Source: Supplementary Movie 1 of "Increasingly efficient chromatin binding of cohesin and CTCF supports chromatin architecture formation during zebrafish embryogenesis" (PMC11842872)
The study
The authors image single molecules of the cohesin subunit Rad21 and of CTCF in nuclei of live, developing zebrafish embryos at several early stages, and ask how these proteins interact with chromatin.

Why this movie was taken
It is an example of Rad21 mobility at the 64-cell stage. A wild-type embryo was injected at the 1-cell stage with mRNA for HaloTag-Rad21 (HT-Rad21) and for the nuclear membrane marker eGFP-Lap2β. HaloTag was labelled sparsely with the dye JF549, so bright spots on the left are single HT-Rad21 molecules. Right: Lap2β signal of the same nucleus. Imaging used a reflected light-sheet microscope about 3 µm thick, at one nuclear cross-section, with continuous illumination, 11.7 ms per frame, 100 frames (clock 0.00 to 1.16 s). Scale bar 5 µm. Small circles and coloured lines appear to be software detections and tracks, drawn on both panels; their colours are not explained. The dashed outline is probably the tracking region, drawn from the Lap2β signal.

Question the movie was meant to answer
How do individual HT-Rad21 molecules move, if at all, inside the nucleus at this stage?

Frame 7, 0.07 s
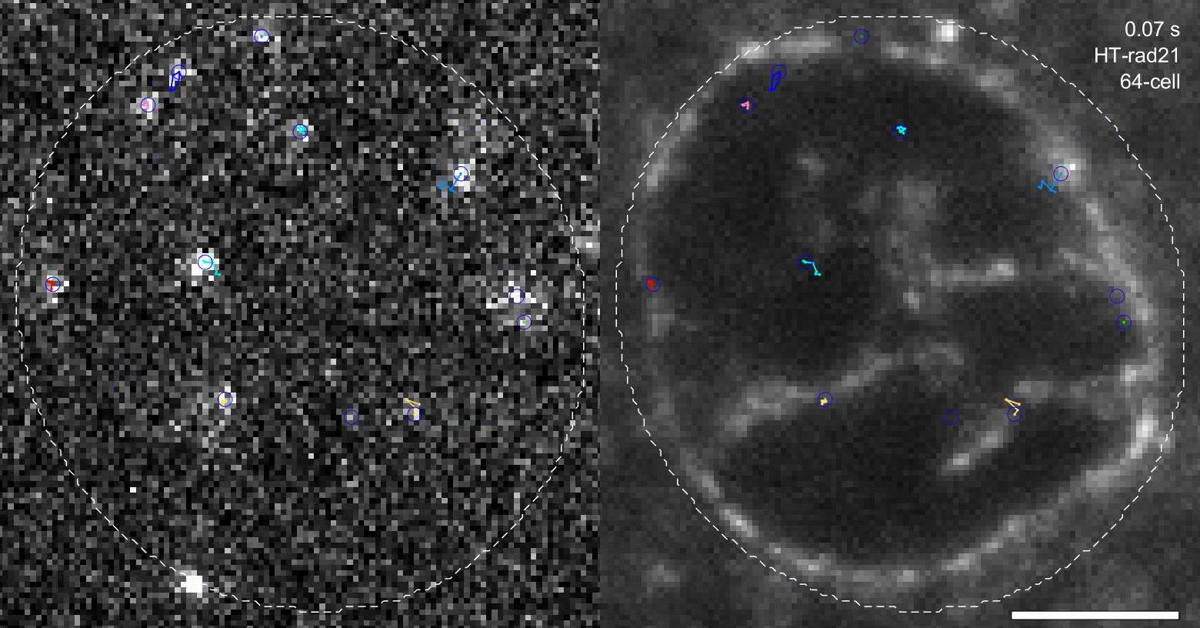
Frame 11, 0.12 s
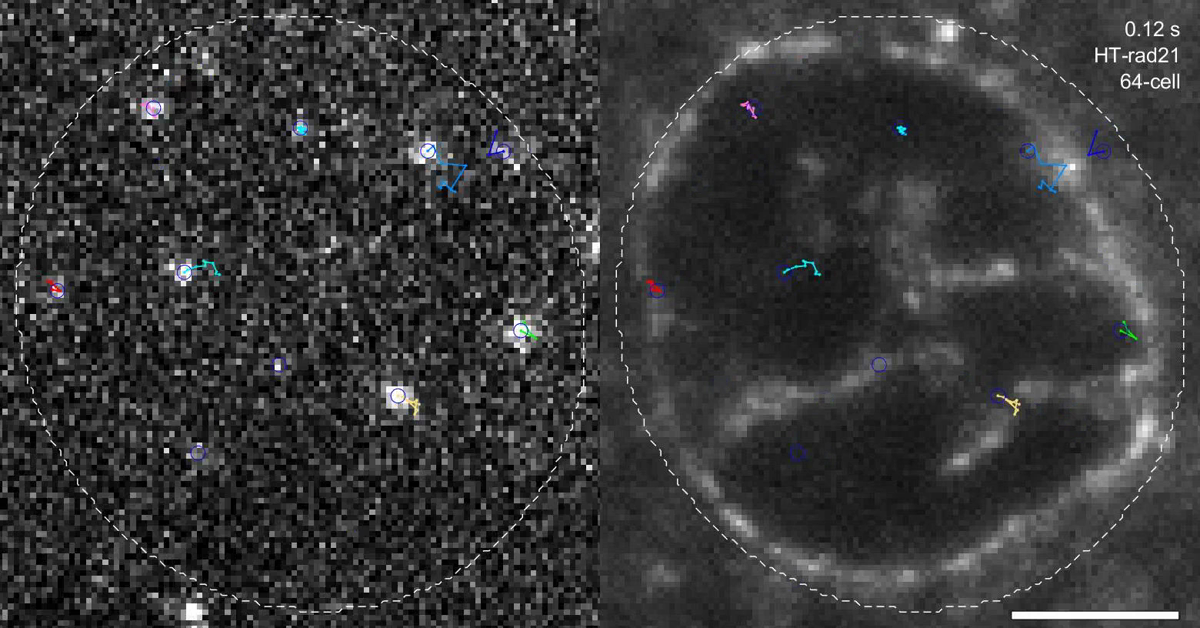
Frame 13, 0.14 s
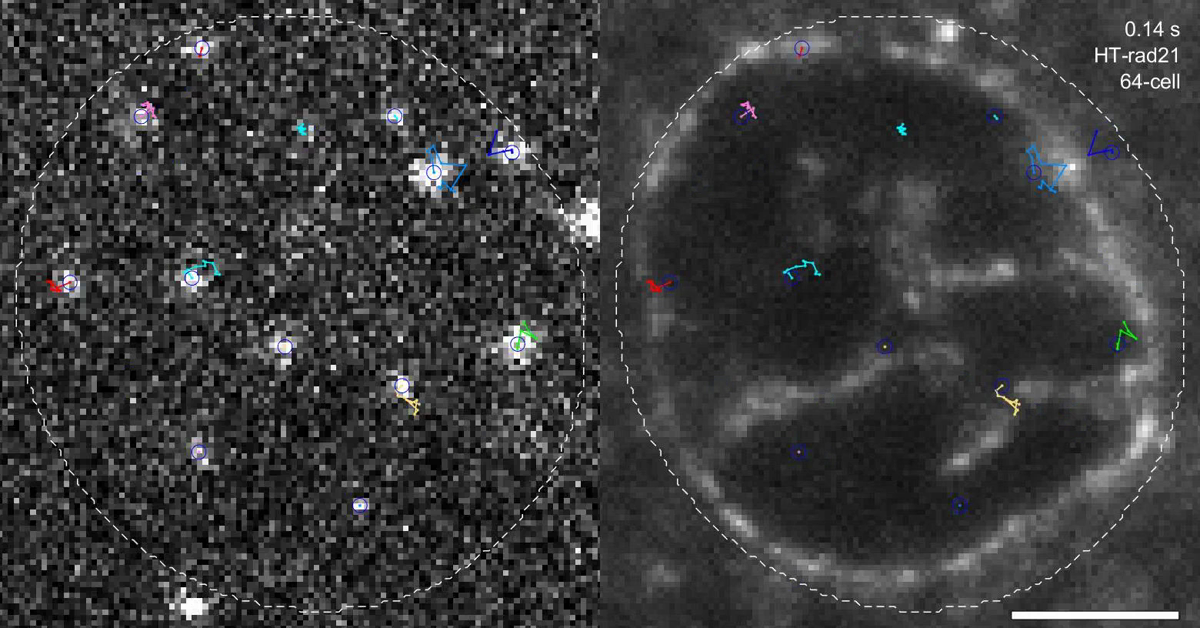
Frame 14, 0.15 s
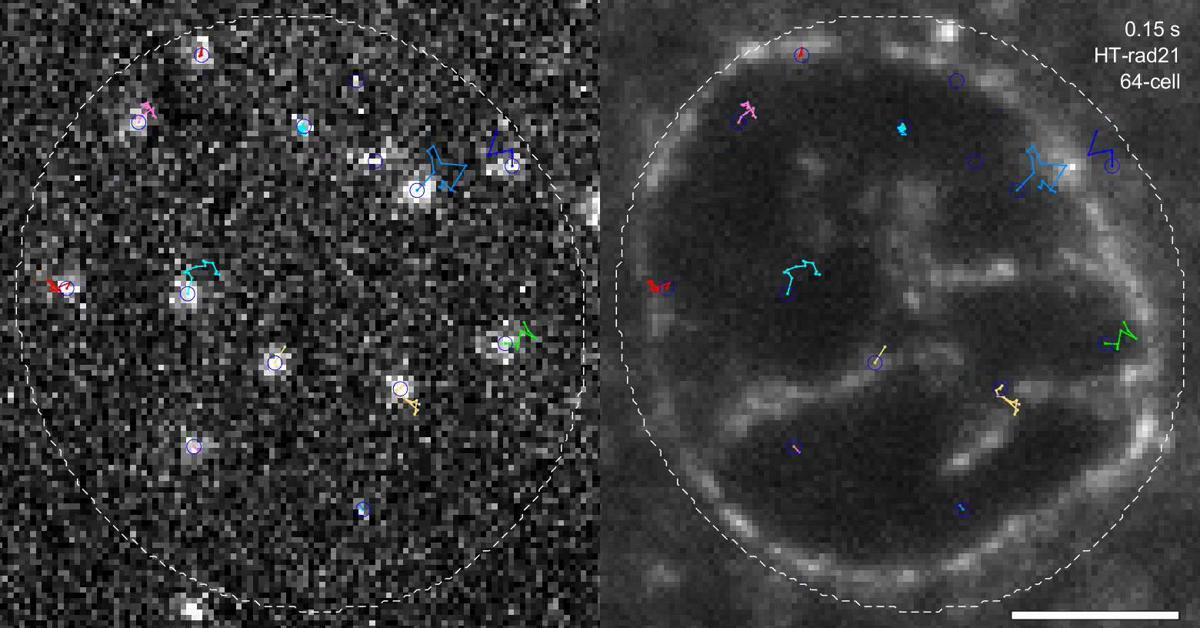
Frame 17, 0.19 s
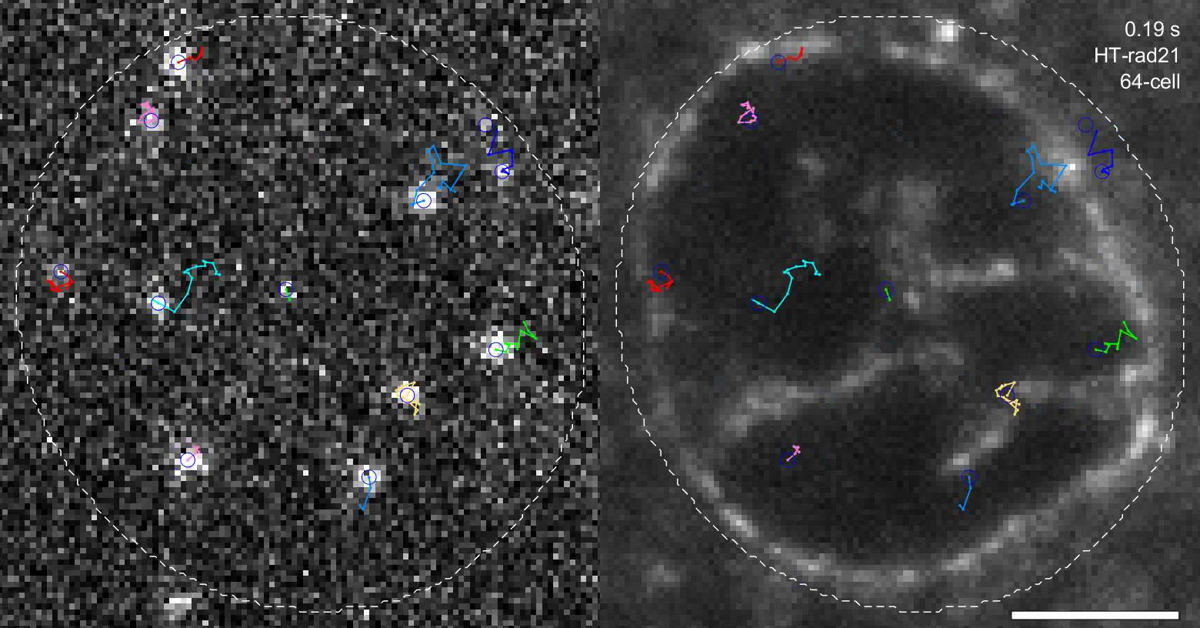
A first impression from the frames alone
One bright HT-Rad21 molecule appears to go through hold, release and second hold. The summary names one bound-like molecule, but this bright one stays in a patch about half a micrometre across from about 0.09 to 0.33 s. It then moves about 1.5 µm within roughly 0.1 s and stays near the Lap2β rim, mostly within a few tenths of a micrometre, until about 0.53 s. The software links it as one track. This is probably the best candidate here for a bright molecule switching between held and mobile states. Chromatin contact is inferred; the second hold could be at the envelope, and slow diffusion can also pause.

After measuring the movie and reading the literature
Apparent hold-release-hold track fits ordinary diffusion
One bright cohesin spot does wander in a small patch, cross to the nuclear rim and linger there, but simulated freely diffusing molecules fit as well, and the rim spot is about twice as bright, so it may not be the same single molecule.

Not run, because no such movie is supplied: the comparison over many nuclei and with the non-binding Rad21 mutant. What follows concerns one track, in one nucleus.

The track exists. From frames 8 to 28 a bright HT-Rad21 spot keeps to a patch about half a micrometre wide inside the upper-left envelope; it then moves over a micrometre in about 0.1 s and ends within a few tenths of a micrometre of the Lap2b rim. The last compact stretch is short, frames 39-46. The software missed it once, at frame 31.

Staying in a patch is not the same as being held. The spot still steps about 0.15-0.17 um per frame inside it, against 0.03-0.09 um for 7 of 9 tracks in the shield movie. A two-state hidden Markov model gains nothing over one diffusion coefficient (P=0.6), although it recovers most strong simulated switches. An explicit trap-free-trap model also fits no better than it does on simulated one-state tracks (P=0.21-0.27). That test finds tight traps 93% of the time, but loose traps of the size seen only 12.5% of the time, so loose trapping remains possible.

Two measurements lean the other way. A compact-transit-compact score is reached in 1.5% or less of one-state simulations; I made it after seeing the track, chosen from about twenty. The transit is also unusually long if D is 0.7 um2/s (P=0.006), though not if it is 1.0-1.3 (P=0.06-0.17).

Identity is in doubt as well. The spot fades at frames 29-31, then about doubles in brightness while broadening, even after allowing for display clipping. Its rise is the largest of 20 linked tracks, though another rises 1.66-fold, and nothing is left at frame 47. A second emitter merging or taking over is a natural reading, permitted by the tracker settings. Against it, the path is continuous through the gap and most brightening comes later.

The paper pools jump distances into three populations, with few immobile molecules at this stage, and plots a coil-arc-coil track in Fig. 1c without comment. Its pre-ZGA bound tracks also have mean jumps of about 0.17-0.23 um, so step size alone cannot rule out binding. Alternating compact and fast search is published for p53 (PMC10575952).

Judgement: positions are seen; held, released and held again is not supported; chromatin and envelope contact are untested. Ordinary slow diffusion with doubtful identity near the rim is the most likely account.

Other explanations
1. Loose local trapping and release of one molecule, still moving inside the patch. About 25%. For: the post hoc score, the straight transit at low D, and a flattening patch MSD. Against: (a) and (b) give no gain, though (b) has 12.5% power for this trap size; brightness doubling.
2. Tight chromatin binding, release, rebinding. About 5%. Against: patch steps 0.15-0.17 um versus 0.03-0.09 um in 7 of 9 shield tracks; tests with 60-100% power see nothing. Caveat: pre-ZGA bound tracks in the paper also have mean jumps of about 0.17 (long) and 0.23 um (short), read from Fig. 2b, so step size alone cannot exclude binding.
3. A second emitter linked across the frame-31 gap or merging near frames 33-39 (compatible with the best explanation or with 1). About 50%. For: fading at 29-31; 0.747-um radius with one gap frame (Supp. Table 27); largest flux rise of 20 links; no residual spot at 47. Against: signal at frame 31 lies between its neighbours, the path is continuous, most of the rise comes at 38-39, after the gap, and another link also rises 1.66-fold.
4. Envelope holding. Cannot tell: closeness only, 8 compact frames, 3-um section, and an almost still Lap2b image.
5. Drift or repeated frames. Unlikely: other spots do not share the transit; no repeats.

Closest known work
Nearest: PMC10575952 (opened). p53 alternates between fast diffusion and compact exploration, with vbSPT transition probabilities between bound, slow and fast states; includes CTCF, not cohesin, and not embryos. What would be left as new is only the same behaviour for Rad21 in a pre-ZGA embryo, and this track does not establish it. 
PMC11842872 (opened): the source; pooled populations and uncommented example tracks. 
PMC5446243 (opened): mammalian Rad21 searches partly by free diffusion (apparent D 1.5 um2/s), partly by nonspecific chromatin association; population level. 
PMC6283880 (opened): zebrafish embryos, reflected light-sheet, transient 0.3-s binding of TBP and Sox19b; other proteins. 
PMC4608688 (abstract only): one- versus two-state choice on single tracks; warns that ignoring localisation error gives false switching.

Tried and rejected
Missing tests: comparison over many nuclei and with the non-binding HT-Rad21-3x mutant cannot be run; no such continuous movie is supplied. Run: one-state simulation with and without blur, and subdiffusion; hidden Markov model with switching controls; well-free-well model with trap controls; displacement null; clipping-aware photometry; flux change in all 20 links. Display saturation as the cause of the brightness rise was considered and did not remove it. Limits: my automatic relinker ends this track at frame 41 and its other links include noise pixels and overlay-colour errors, so the target positions were read frame by frame; fluxes come from an 8-bit clipped, compressed movie.

